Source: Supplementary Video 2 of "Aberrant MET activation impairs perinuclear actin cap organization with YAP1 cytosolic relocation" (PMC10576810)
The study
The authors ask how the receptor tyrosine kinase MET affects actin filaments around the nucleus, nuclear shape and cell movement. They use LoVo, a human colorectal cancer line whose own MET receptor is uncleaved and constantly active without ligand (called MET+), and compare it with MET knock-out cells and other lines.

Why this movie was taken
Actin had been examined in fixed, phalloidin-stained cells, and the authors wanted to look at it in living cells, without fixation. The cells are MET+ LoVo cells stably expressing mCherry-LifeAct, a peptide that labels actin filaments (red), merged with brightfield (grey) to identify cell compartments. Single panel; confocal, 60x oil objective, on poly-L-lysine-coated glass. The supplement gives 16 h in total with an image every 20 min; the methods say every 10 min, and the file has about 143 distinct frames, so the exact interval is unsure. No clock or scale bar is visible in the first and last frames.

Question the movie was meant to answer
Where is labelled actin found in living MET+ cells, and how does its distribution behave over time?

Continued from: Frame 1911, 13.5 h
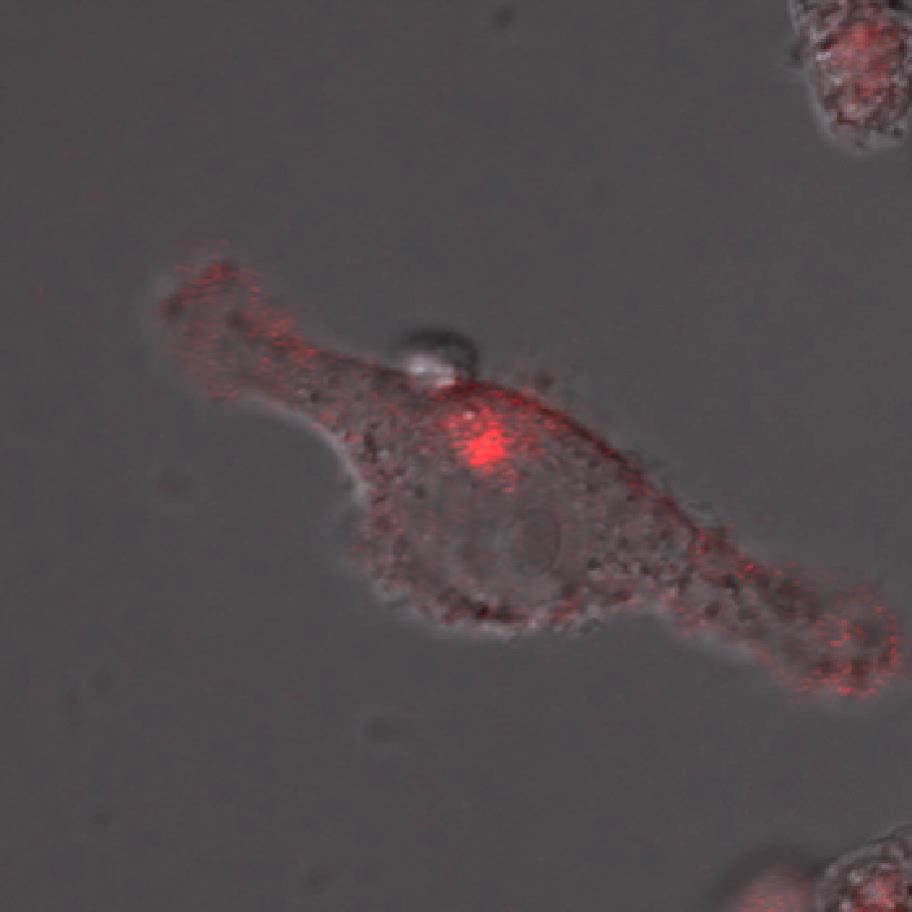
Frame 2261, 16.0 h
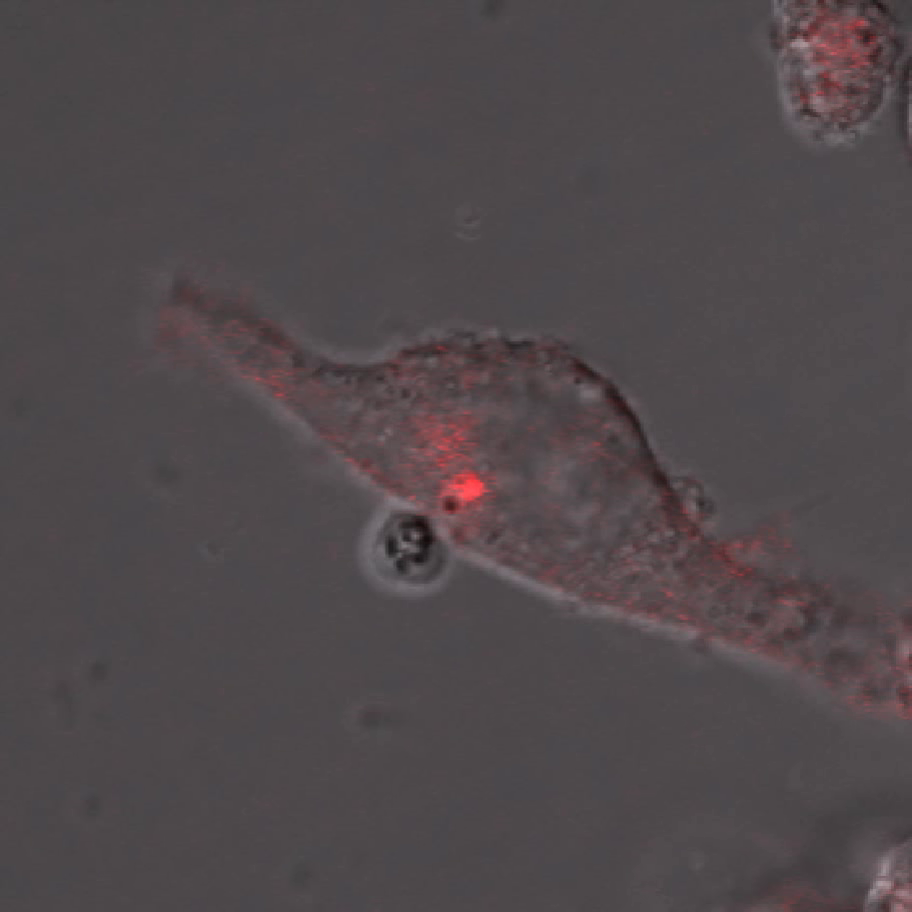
The cell holds the compact lobe of its mass on the upper side until 14.8 h, then rolls once more in a crossing slow enough to follow. The round body overlies the LifeAct mass at 15.0 to 15.2 h, reaches the lower margin by 15.6 h and protrudes beyond it by 16.0 h. The two-part mass flips with it: its compact lobe faces the body before and after, while the granular cluster changes from the lower to the upper side of the lobe. That inversion strongly supports rolling about the long axis. It also qualifies the 13.5 h note, since here the body moves ahead of the mass and some coupling persists. The body's granular contents suggest a cell fragment, perhaps an apoptotic body.

The bulge over the nucleus has switched to the upper side, and the upper arm has narrowed. The cell was already about 15% longer than at the start at 14.2 h, with both tips in view. The lower arm now leaves the field, so the final length and any migration cannot be judged.

LifeAct remains in a mobile juxtanuclear complex, with weaker cortical signal and no resolved perinuclear ring, but both pools have faded. The rest of the cell has lost more than half its signal and the near-saturated core has shrunk several-fold, while neighbours stayed as bright. Even bleaching of the field or a failing lamp would not spare them, so this cell is probably losing probe or labelled filaments, though slow rounding or focus may add to it. Whether the complex is filaments or labelled vesicles stays open.

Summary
This MET+ LoVo cell works as a body suspended between two adhesive pads. Cortical actin grips and ruffles at the pads, while contractile tension, inferred because myosin is not labelled, probably shapes the body between them. From 0.0 h, LifeAct marked the pad rims and cortex weakly and one juxtanuclear mass strongly. From 1.5 h the mass usually resolved into a compact lobe and a granular cluster. It crossed the cell's long axis about a dozen times: to the lower side by 1.1 h, back by 2.1 h, down at 3.2 to 4.5 h, up by 4.8 h, and so on until a final crossing by 15.6 h. It also swung along the axis past the nucleolus: toward the lower pad at 2 h, the upper pad at 5 to 9 h, the lower pad by 11.4 h and the upper pad by 13.5 h. The nucleolus moved opposite to the mass in some crossings (4.3 to 5.0 h, 12 to 13.2 h) but stayed near mid-width at 5.3 to 6.5 h, so the nucleus probably turned with the cytoplasm, not always measurably. Spindle, bulged and stalked shapes all reversed. The cell lengthened by only about 15% by 14.2 h; after that its lower tip left the field, so late migration cannot be judged.

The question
The movie answers this partly. In this living cell, LifeAct is concentrated in one bright mass beside the nucleus, with weaker signal along the cortex and at the pads (0.0, 5.3 and 11.0 h). The mass persists for 16 h but changes side and shape, and it fades. Its near-saturated area falls to about half by 7 h and several-fold by 16 h, and the rest of the cell loses more than half its signal. Both pools fade together, so actin is not simply moving from one to the other. Neighbours keep their brightness, which argues against even bleaching or a lamp change, unless their signal is partly autofluorescence. Brief dips, as at 2.1 h, are probably focus. No continuous perinuclear ring or cap is resolved, though one optical section could miss it. The movie cannot prove that the mass is filaments or depends on MET: it follows mainly one cell, without a MET knock-out comparison.

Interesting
First, the interior rolls and tips repeatedly between fixed ends. With a new view only about every 20 min, rocking and continued rotation cannot be separated. In bipolar glioma cells nuclei oscillate too, driven by dynein in one line and by actomyosin in another (PMC3972233). I am fairly confident of rolling, not of its cause. Faster 3D imaging with nuclear and membrane labels, plus blebbistatin or nocodazole, would separate these; MET inhibition would test dependence on MET.

Second, the mass keeps a compact lobe and a granular cluster while fading. It could be pericentrosomal actin, which in resting lymphocytes tethers the centrosome to the nucleus (PMC4802043), actin on Golgi or endosomes, or probe collected in lysosomes, where mCherry stays fluorescent (PMC3931630). The two parts are probably real; their identity is open. Centrosome, Golgi and LAMP1 markers, phalloidin in the same cell, latrunculin, and an mCherry-only control would test this; measuring total probe per cell would show whether the fade is lost probe.

Third, an unlabelled round body stays attached for 16 h and usually travels with the mass, although it lagged at 12.3 and 13.2 h and led at the final crossing. It may be an apoptotic fragment held on a moving cortex. Attachment is clear, identity uncertain. Annexin V and membrane dyes, or adding beads to the surface, would test it.

